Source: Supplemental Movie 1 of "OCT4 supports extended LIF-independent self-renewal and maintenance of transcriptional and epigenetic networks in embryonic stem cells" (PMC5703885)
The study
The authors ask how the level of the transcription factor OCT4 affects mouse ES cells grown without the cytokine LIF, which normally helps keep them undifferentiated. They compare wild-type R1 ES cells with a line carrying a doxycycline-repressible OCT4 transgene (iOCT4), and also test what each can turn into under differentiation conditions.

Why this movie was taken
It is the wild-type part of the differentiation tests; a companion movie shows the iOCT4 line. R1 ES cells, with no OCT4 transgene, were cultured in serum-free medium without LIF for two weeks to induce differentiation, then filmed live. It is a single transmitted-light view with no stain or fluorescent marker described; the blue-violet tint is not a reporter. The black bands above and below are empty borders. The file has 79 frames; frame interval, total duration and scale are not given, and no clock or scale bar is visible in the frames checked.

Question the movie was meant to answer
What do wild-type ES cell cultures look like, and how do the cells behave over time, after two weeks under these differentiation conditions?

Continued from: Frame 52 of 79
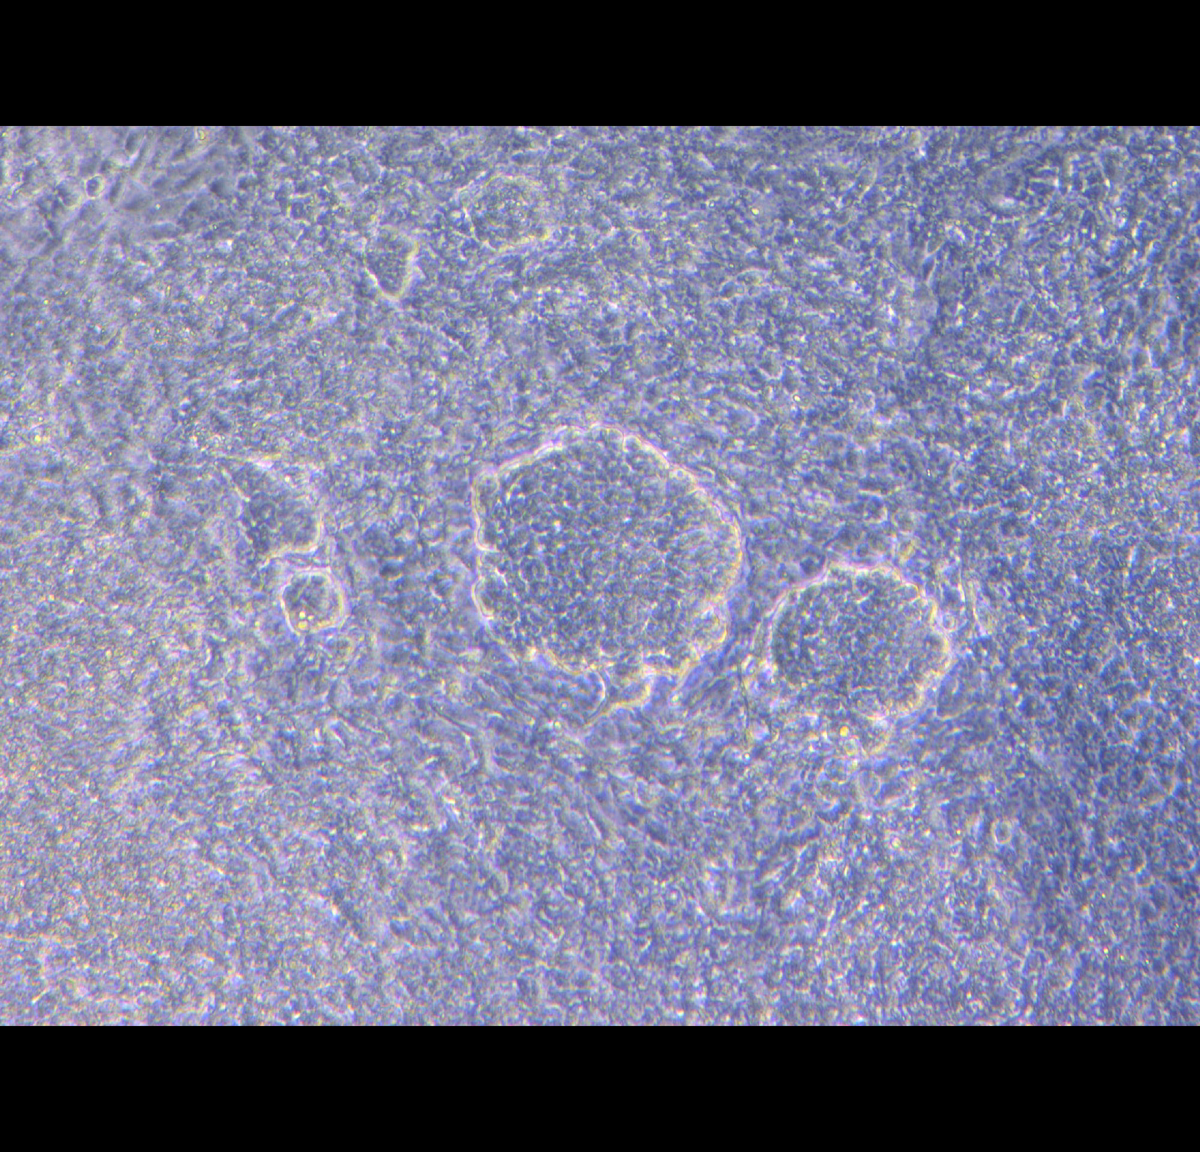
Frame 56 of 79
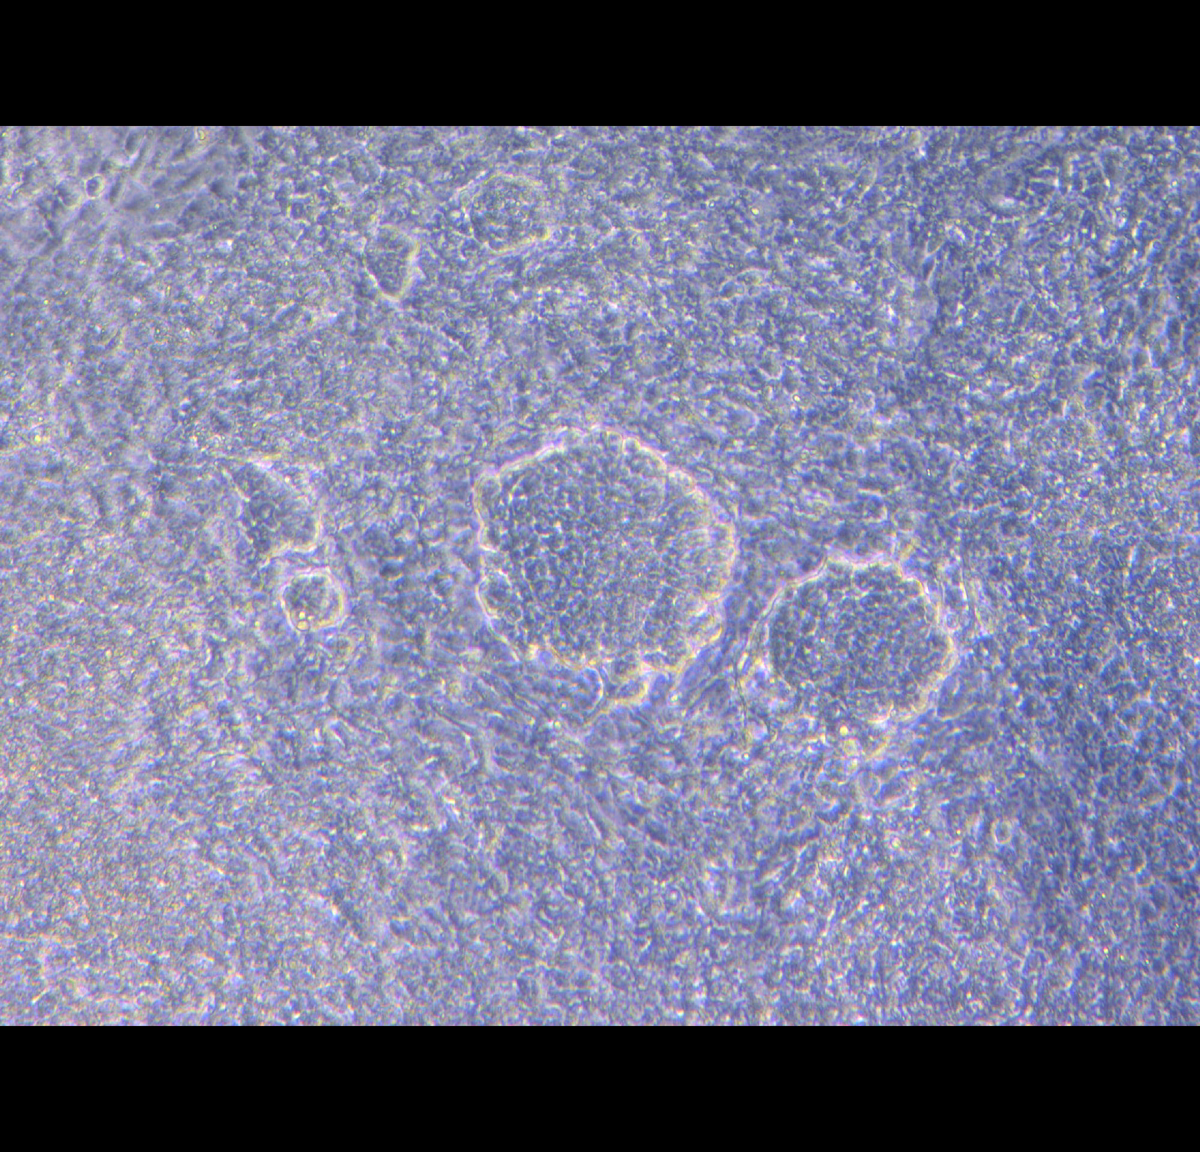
The central island is contracting for the eighth time, six frames after its seventh and four frames after the neighbour fired alone. The neighbour had nearly re-expanded by frame 53, and both large islands then rested through frame 55. Now the central island's margins draw in and its cells bunch, with folds near the right edge. Its upper margin lags behind the right and lower ones, as at the start of the beat at frame 4, so this beat has probably been caught early, before excitation or force has fully reached the upper side.

The neighbour only leans toward it, its upper and far margins staying expanded. Each island therefore shortens while the other is extended, so each has its own contractile cells. The two small islands on the other side twitch in this same frame.

The six-frame pause equals the shortest so far, and both such pauses contained a neighbour beat that came two to three frames after a central one. Stretch or weak coupling might bring the central pacemaker to threshold sooner. Two cases are few, though, and the varying lag between the islands, from overlapping at frame 43 to several frames here, argues against excitation conducted along a fixed path.

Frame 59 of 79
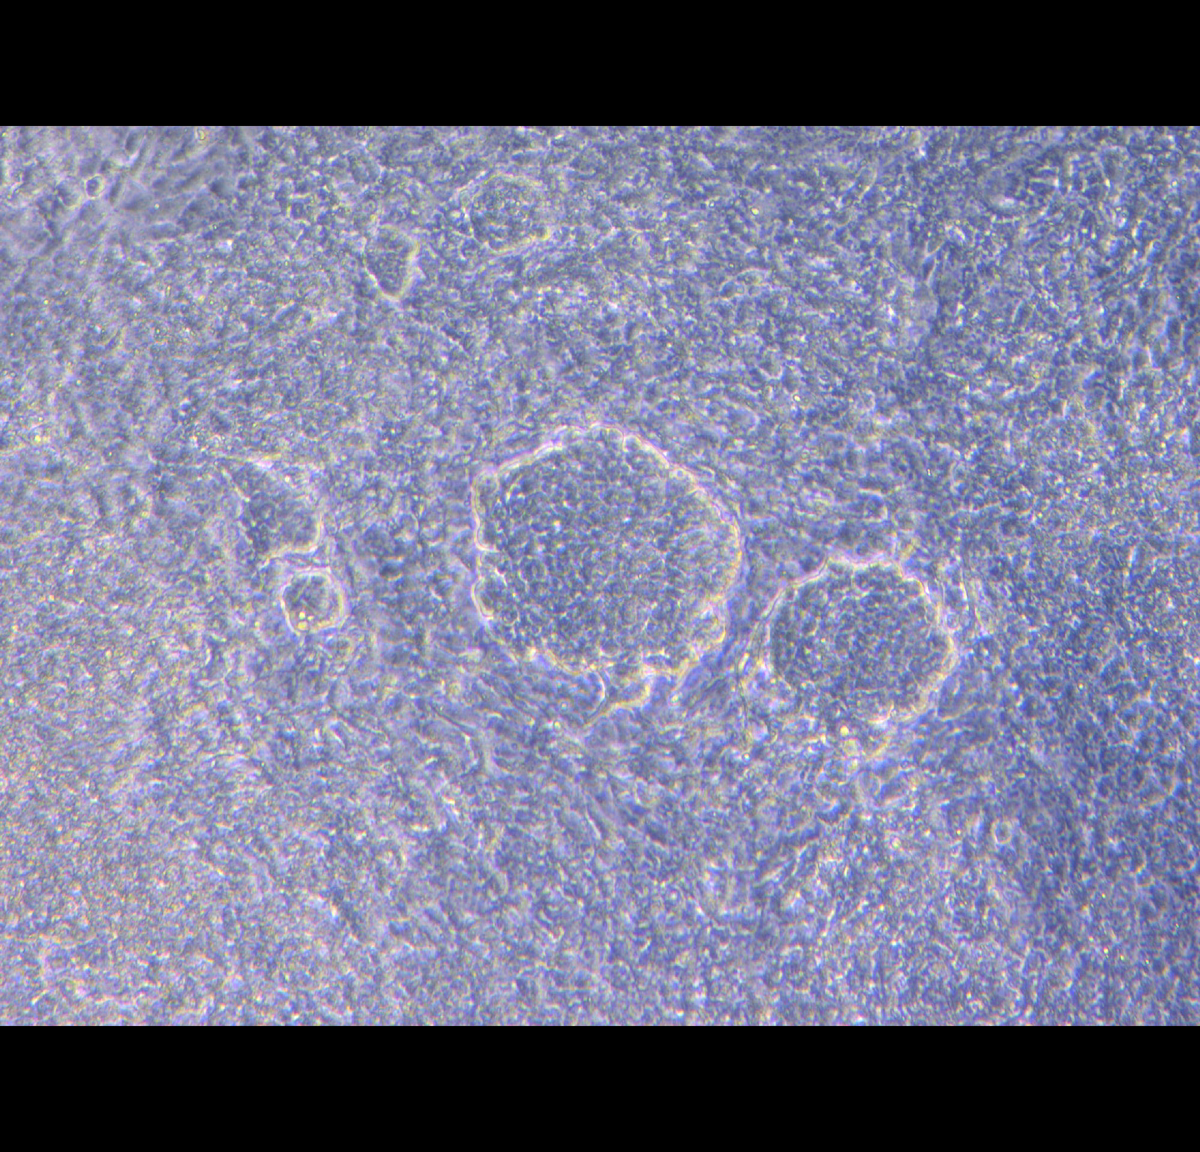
The central island is relaxing from its eighth contraction, and this time the recovery is visible in stages. At frame 57 all its margins have recoiled about two-thirds of the way, by frame 58 the recovery is nearly complete, and the outline then holds to frame 59. More shortening than usual remains one frame after the contracted image, and the upper margin had lagged at frame 56. Both fit that frame having been caught earlier in the beat than most. Calcium removal and cross-bridge detachment probably account for the early recoil, with the slower remainder coming from stretched matrix and junctions.

The neighbour stays expanded throughout, so the central beat triggers no visible response there. Refractoriness is an unlikely reason, because the neighbour had relaxed by frame 53 and its sodium and calcium channels had probably recovered. This favours separate pacemakers, or gap-junction links that often fail to carry excitation.

Beating continues elsewhere: the triangular island twitches at frame 58 and the carpet at the far edge of the field at frame 59, neither with a response in the large islands.

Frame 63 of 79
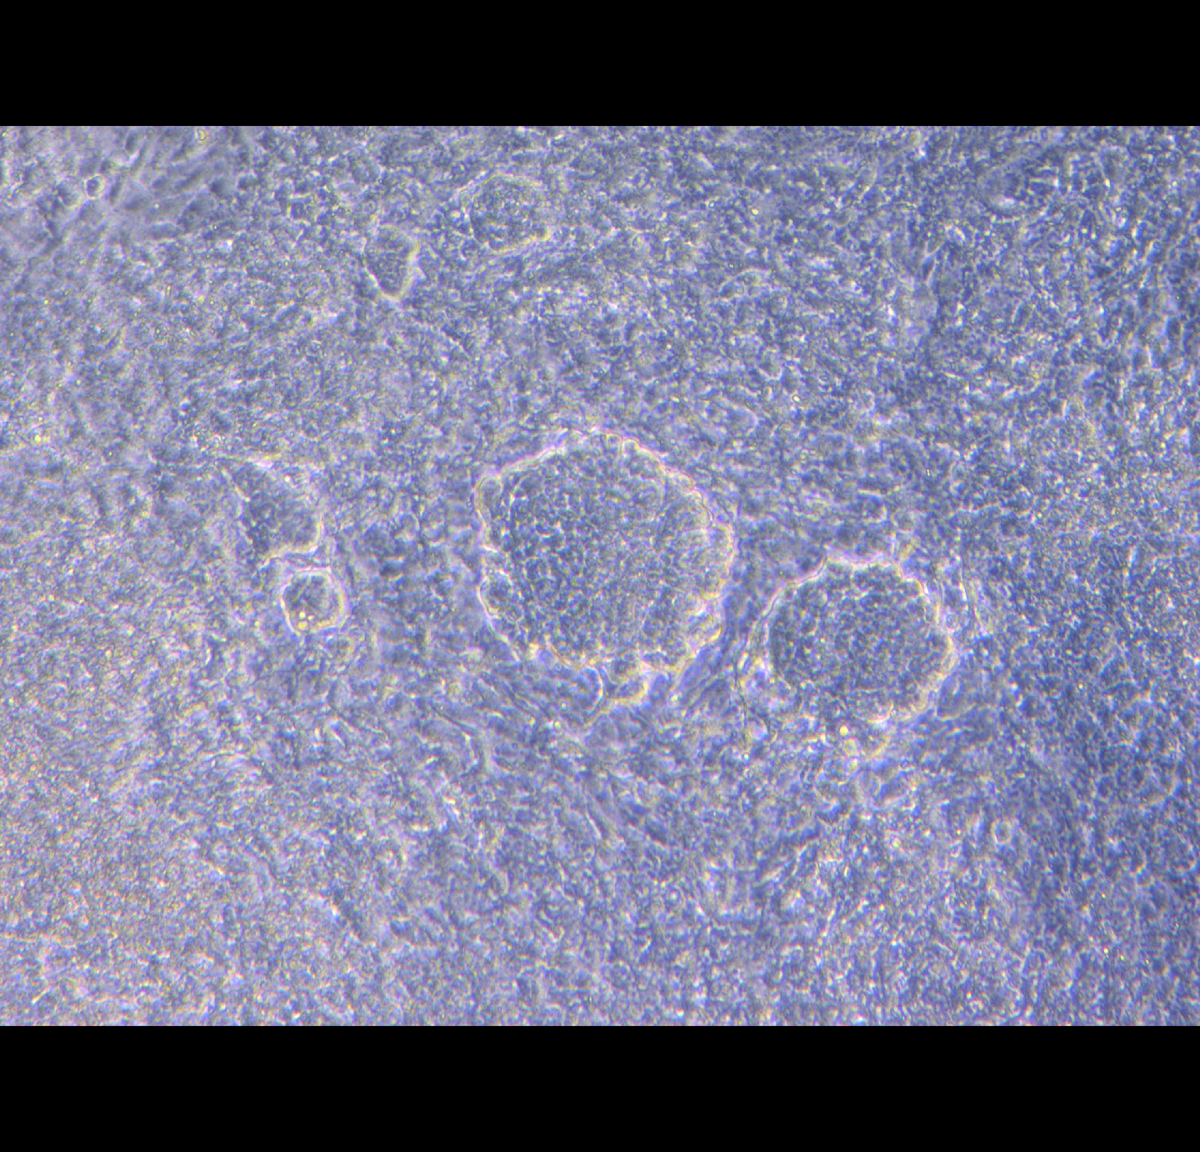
The central island is contracting a ninth time, seven frames after the eighth, and the neighbour has beaten just before it. Both rested expanded through frame 61. At frame 62 the neighbour's whole rim draws inward almost as far as at frame 52, while the central island is still extended and its facing margin is tugged slightly outward. By frame 63 the neighbour has mostly re-expanded, and the central island's margins have drawn in all round, with its cells bunched and folds along the right side. The neighbour's near margin now leans toward it, tugged in turn, so the two patches pull on each other mechanically.

The neighbour precedes the central island by one frame here, overlapped with it at frame 43 and followed it by two frames at frame 52. Such a shifting lag fits two pacemakers drifting in and out of phase better than conduction along a fixed path, though intermittent gap-junction coupling remains possible. The neighbour's recent beats, at frames 43, 52 and 62, are nine to ten frames apart, slower than the central island's recent six or seven.

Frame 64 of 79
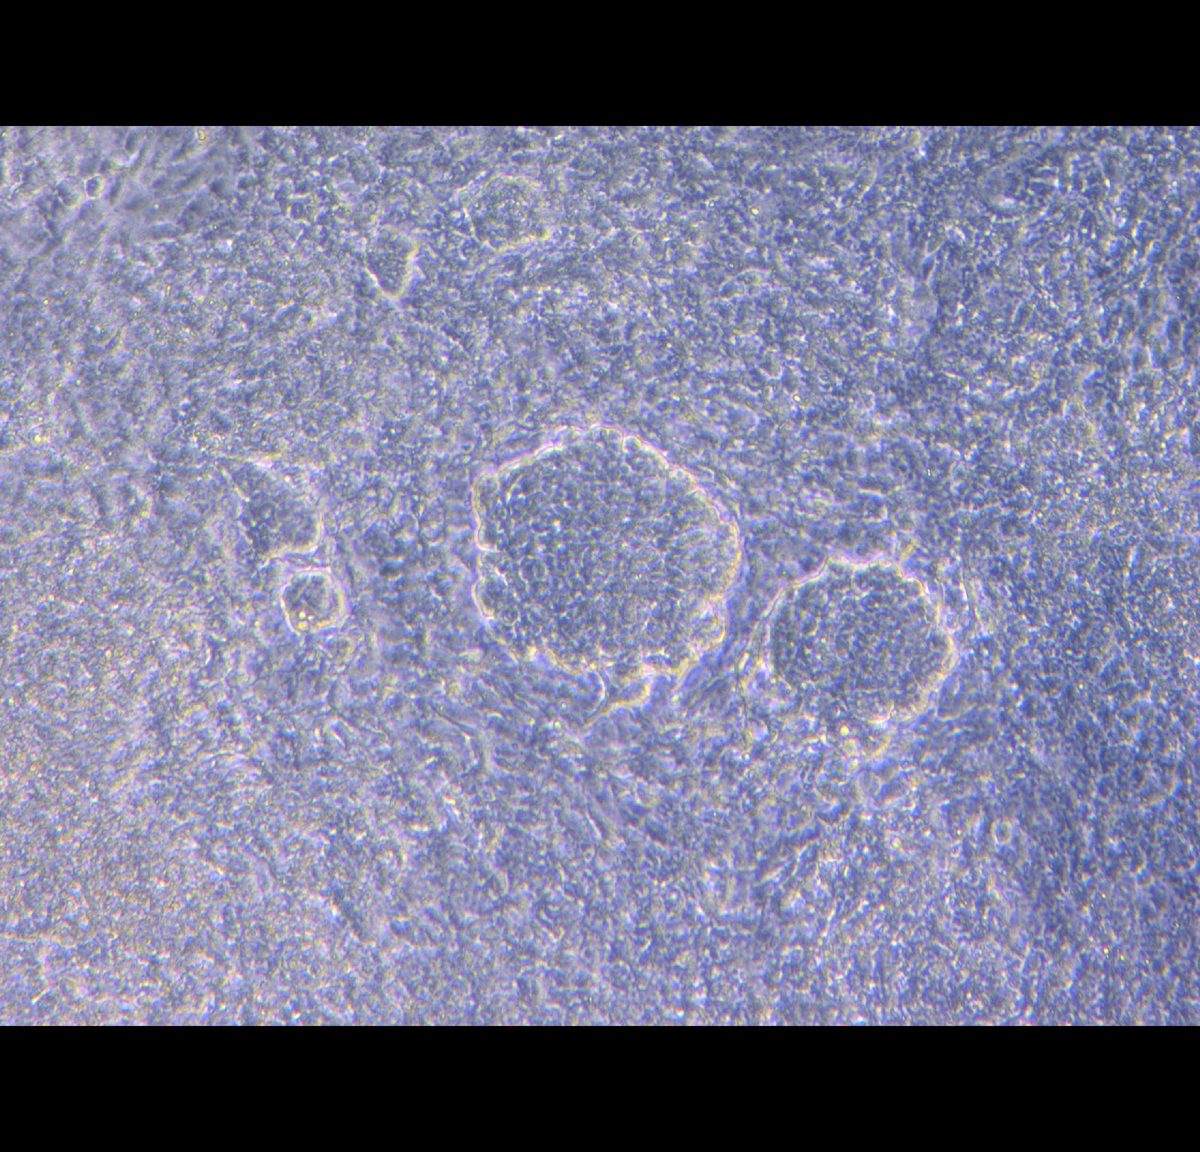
The central island is relaxing from its ninth contraction, with most of the recoil again completed within one frame step. Its margins have moved outward on all sides and its bunched cells have spread into a more even mosaic, although fine fold-like lines persist inside the right edge. The same notches and border cells reappear, so repeated beating has not visibly rearranged the island or left it shortened. Its cells probably still have enough ATP to detach cross-bridges and pump calcium away.

The neighbour's near margin eases back as the pull is released, while its upper and far margins are expanded, so the central beat is not followed by a visible response there. Unlike after the eighth beat, refractoriness is a plausible reason this time, because the neighbour fired only two frames earlier. This silence therefore does little to separate independent pacemakers from intermittent gap-junction coupling. The triangular and ring-shaped islands farther off twitch in this frame, while the central island recovers.

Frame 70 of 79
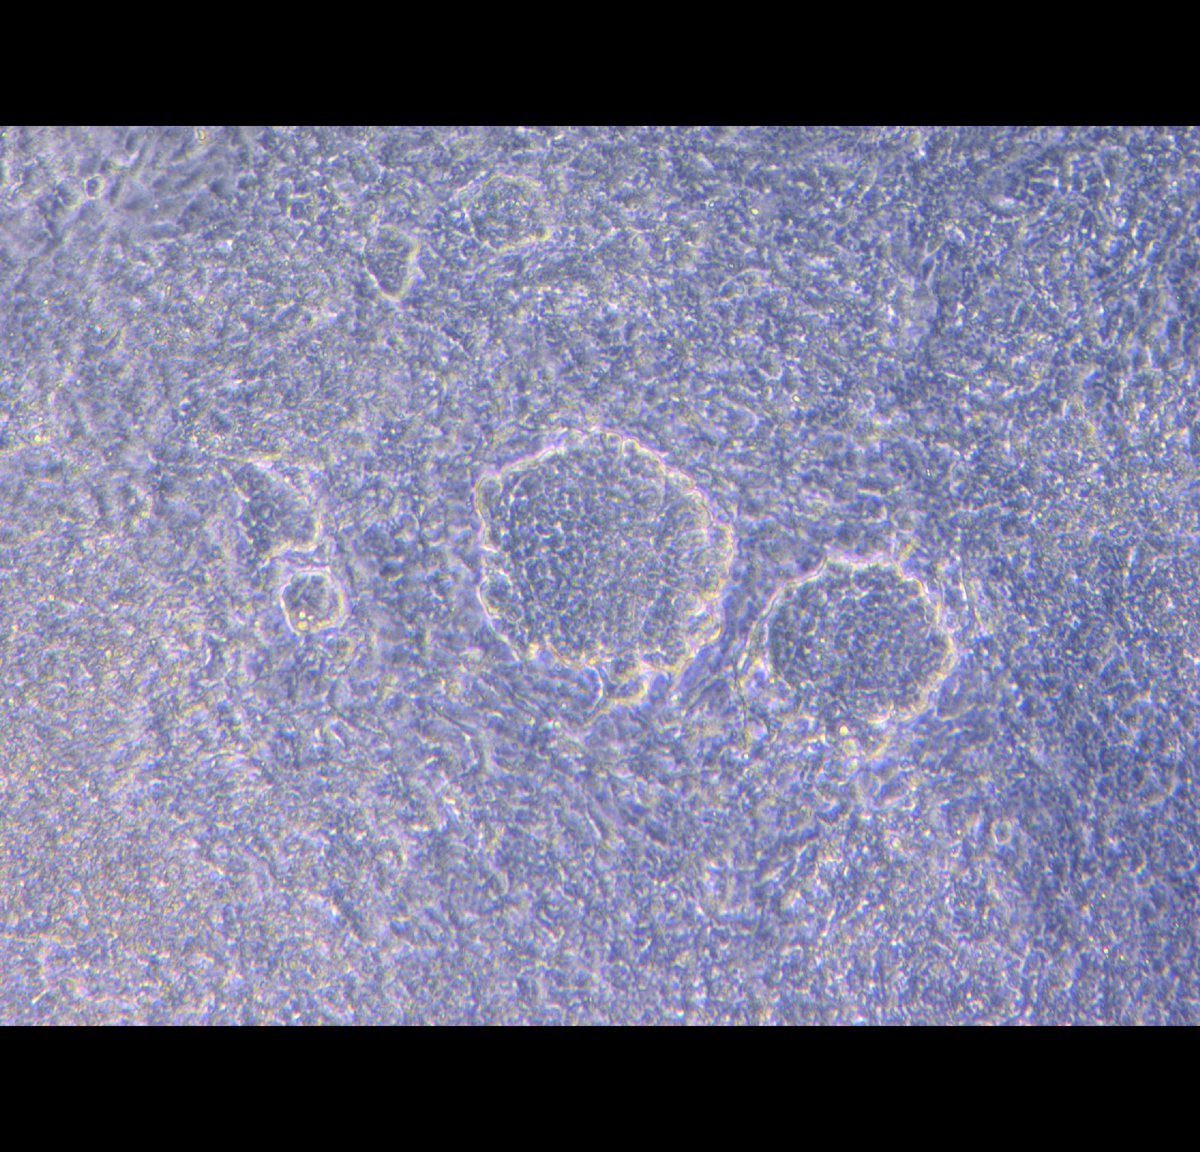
The central island is contracting a tenth time, and no beat in the neighbour comes before it. It rested expanded through frame 69. By frame 70 its margins have drawn in on all sides, its cells have bunched, and folds have returned inside the right edge. The neighbour's upper and far margins stay extended, while its near margin leans toward the central island, as a passive tug would produce. One of the small paired islands and the ring-shaped island twitch in the same frame, and the carpet at the far edge had jerked at frame 65 without any central response.

The central island therefore does not need the neighbour to trigger it, which weakens a neighbour-led sequence and favours a pacemaker of its own.

Its last four pauses are seven, six, seven and seven frames, shorter and more even than the eight, nine, six and nine before them. Its pacemaker cells may now be depolarising slightly faster, or settling into a steadier pace.

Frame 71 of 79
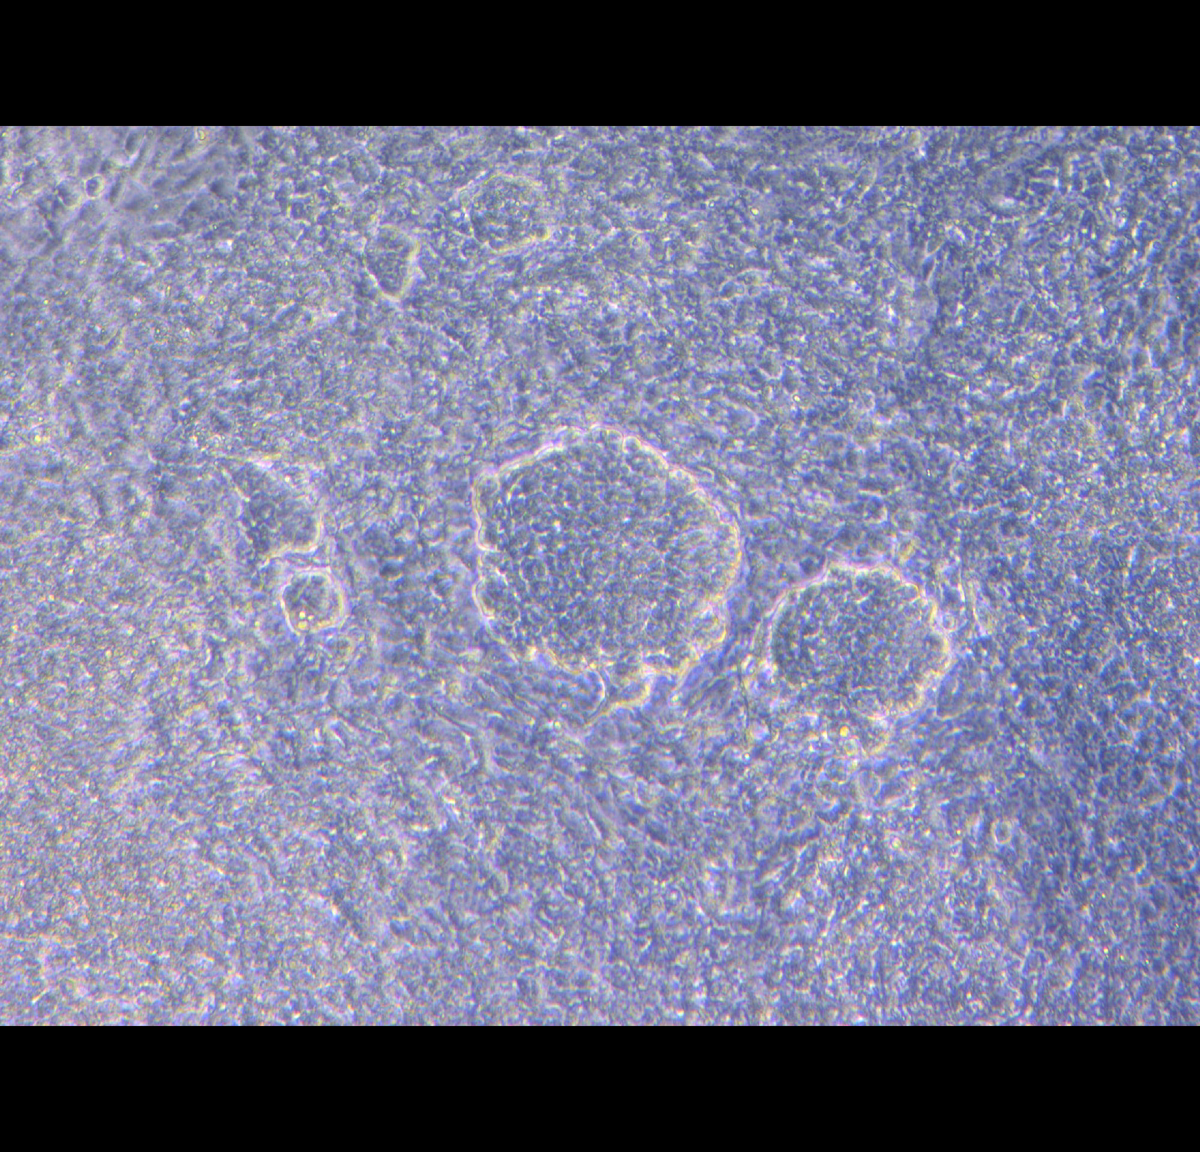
The two islands are now in opposite phases: the neighbour is contracting while the central island relaxes from its tenth beat. The central island's margins have moved back outward, its cells have spread and most right-side folds have opened. In the same step the neighbour's upper and far margins, extended at frame 70, draw inward. Its near margin moves away from the central island, as expected from its own shortening plus release of the tug.

The firing order has reversed, with the central island leading by one frame instead of trailing as at frames 62–63. That argues against a fixed neighbour-led sequence. The neighbour's latest beats, at frames 43, 52, 62 and 71, are nine to ten frames apart, while the central island's over the same stretch are six to seven apart. Two different average rates are hard to explain by one driving the other beat for beat, and fit separate pacemakers, probably in cardiomyocyte-like cells. Excitation spreading from the central island remains possible for this one beat, but the neighbour was due to fire about now anyway.

